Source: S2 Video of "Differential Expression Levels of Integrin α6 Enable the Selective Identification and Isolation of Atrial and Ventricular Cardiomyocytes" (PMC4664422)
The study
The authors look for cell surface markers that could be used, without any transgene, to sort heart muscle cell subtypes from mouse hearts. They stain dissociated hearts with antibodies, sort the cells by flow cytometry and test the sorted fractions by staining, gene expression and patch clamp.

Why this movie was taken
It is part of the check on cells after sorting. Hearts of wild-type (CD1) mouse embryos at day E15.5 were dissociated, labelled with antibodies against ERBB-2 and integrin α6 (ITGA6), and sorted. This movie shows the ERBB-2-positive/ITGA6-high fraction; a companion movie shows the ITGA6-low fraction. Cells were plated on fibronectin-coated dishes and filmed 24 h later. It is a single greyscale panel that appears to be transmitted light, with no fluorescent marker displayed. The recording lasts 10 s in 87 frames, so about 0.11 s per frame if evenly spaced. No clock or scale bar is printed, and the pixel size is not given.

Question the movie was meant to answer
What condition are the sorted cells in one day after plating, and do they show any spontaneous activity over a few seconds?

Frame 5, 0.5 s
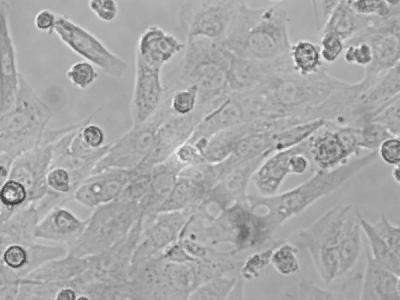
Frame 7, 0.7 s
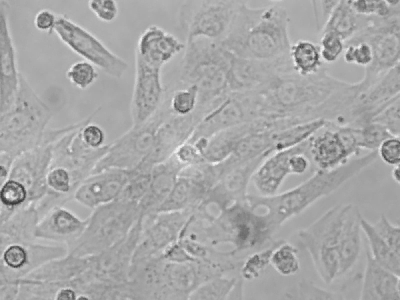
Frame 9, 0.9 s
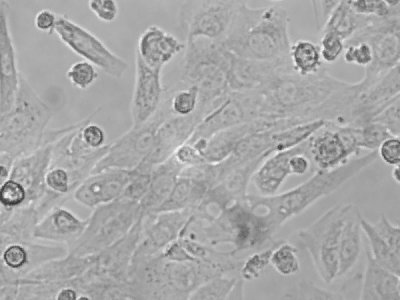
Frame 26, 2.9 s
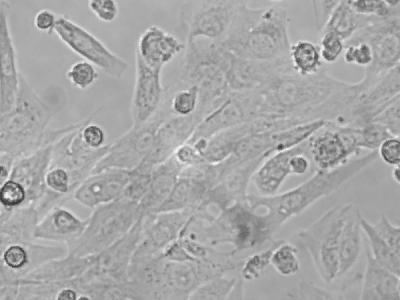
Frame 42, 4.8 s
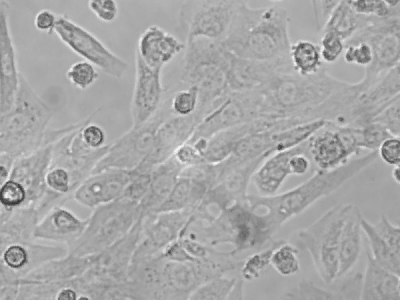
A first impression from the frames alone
One cell makes small extra movements between sheet beats, at a fairly constant delay after each beat. The notes record brief shifts of this cell near 0.5, 1.4, 2.3, 3.1, 8.3 and 9.1 s while its neighbours rest. Set against the listed beat onsets, the five that can be timed follow the preceding beat by about 0.4 to 0.6 s. That could be an aftercontraction from late calcium release triggered by the beat, rather than an independent pacemaker, whose twitches should drift in phase. A cell following a faster source with 2:1 block of the sheet could give a similar pattern. It is known that overloaded sarcoplasmic reticulum can release calcium late after a beat. Which of these applies here is inference. The movements are small, less regular in the middle of the movie, and timed only to about 0.1 s.

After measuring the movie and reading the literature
One heart cell twitches between its neighbours' beats
In a sheet of mouse fetal heart cells beating about once a second, one triangular cell also twitches by itself about half a second after nine of ten beats, but the movie cannot tell whether this is a late after-twitch or the cell's own faster rhythm.

What cannot be decided comes first: the movie shows movement only, so neither calcium release nor voltage nor coupling can be tested, and everything below concerns one cell in one 10 s recording.

Most of this culture beats as one sheet, about every 0.94 s. The triangular cell beside the gap also contracts alone. A template of its twitch finds nine mid-cycle events, frames 5, 13, 21, 28, 36, 45, 51, 72 and 79, one in 9 of 10 complete sheet cycles. In the six that could be put to the strict test, the signal was 0.35-1.39 against a maximum of 0.081 in other quiet tissue. The neighbours are still at those frames, which argues strongly against recoil and excludes a field-wide focus change. The delay after the beat is 0.48 +/- 0.07 s, less variable than the interval to the next beat. The observation therefore stands, and is fuller in mid-movie than the first reader could see.

The cause is less clear. The cell also twitches one frame before the sheet in 3 of 10 cycles, at 23, 32 and 39. I first took these as second beats of a fast cell restarted by the sheet, and a simulation counting them agreed. Checking cycle by cycle did not: a restarted cell should twitch again in the long cycles, but only 1 of 3 did, against 2 of 4 short ones, a pattern the model gives in about 1% of runs or fewer. One twitch per beat plus an occasional early start of the next beat gives it in about 28%, with the early-start rate fitted to the data. That leaves the reader's aftercontraction slightly ahead. Its own support is thin: the single silent cycle follows the longest interval, but the trend with interval is not significant (p 0.16).

An isolated rod-shaped cell, with no visible contact with the sheet, twitches privately at the same median interval, with looser timing (SD 1.0 frame). Fast private beating is thus available in this dish, and short movies can look locked. Free-running timing fitted this cell in about 1% of simulations, by criteria chosen afterwards. The companion movie had no such cell.

The paper reports only spontaneous contractions; its Fig 4 shows stills and staining, and Fig 7 shows cells firing about every 0.4 s. Isolated mouse heart cells often beat faster than clusters. This is a real, unreported, biologically ordinary event of undetermined cause; pacing with calcium or voltage imaging would decide.

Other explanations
1. Fast pacemaker cell reset by each sheet beat, about 20%. For: constant delay; the isolated rod shows a similar median interval; example cells in Fig 7A fire about every 0.4 s. In a count-only simulation it matched in 0.04-0.83 of runs. AGAINST, and decisive enough to demote it: a reset cell should twitch again in LONG cycles, but 1 of 3 did, while 2 of 4 short cycles did; joint probability 0.000-0.011. It also cannot explain the silent 9-frame cycle (P at most 0.0003), unless twitches fell between frames.
2. Faster source with 2:1 block of the sheet, or mutual loose coupling, about 25%. For: sheet interval is about twice the cell's; cell leads in 3 of 10 cycles. Against: no neighbour carries the extra beats; sheet intervals of 11 and 9 frames do not follow steps of 4; the cell is silent from about 61 to 66. Not simulated.
3. Free-running independent pacemaker, about 15%. For: the rod proves free private beating here, and its first delays, 4.1 +/- 1.0 frames, show how a short movie can look locked. Against: joint fit 0.004-0.012, criteria chosen after seeing the data.
4. Recoil, focus, noise or another unlisted cause, about 5%. Against recoil and focus: neighbours and field still; against noise: far above null.

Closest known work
Nearest opened: PMC8178324 (passages): in mouse primary cardiomyocytes, mean beat intervals of 73 isolated cells spread from 0.12 to 5.3 s, 63% shorter than the fastest of 6 clusters. Same: single cells with faster rhythms than synchronised groups. Left as new: one cell inside a beating sheet with private twitches at a near-constant delay.
PMC5684290 (passages): model of coupled embryonic mouse cells following the steadier partner; no extra beats in the passages read.
PMC9866089 (passages): E10.5 mouse cultures beat from two days and show synchrony only after three; differs in age and aim.
PMC9541716 (opened by keyword, no match).
Listings or abstracts only, not opened: PMC12900431 (phase resetting in hiPSC-cardiomyocytes); PMC3857829 and PMC10432190 (late calcium release). No opened paper tests the aftercontraction reading in fetal sheets.

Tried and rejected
- My first reading, a fast cell reset by each beat: the count-only simulation supported it, but the test cycle by cycle went against it.
- Optical-flow displacement: visible but noisy.
- Local-energy detector: missed this cell because its frequent twitches inflate the baseline, though it found the rod; replaced by the template.
- Phase concentration over all events: R2 0.50, p 0.03, against rod 0.27, p 0.38; with quiet-frame twitches only, R2 is 0.34. Not relied on, since sheet-beat events may be passive drag.
- This cell as consistent pacemaker of the sheet: leads in only 3 of 10 beats.
- Calcium-loading trend with preceding interval: p 0.16, not shown.
- S1 candidates move only with the sheet's contraction and relaxation.

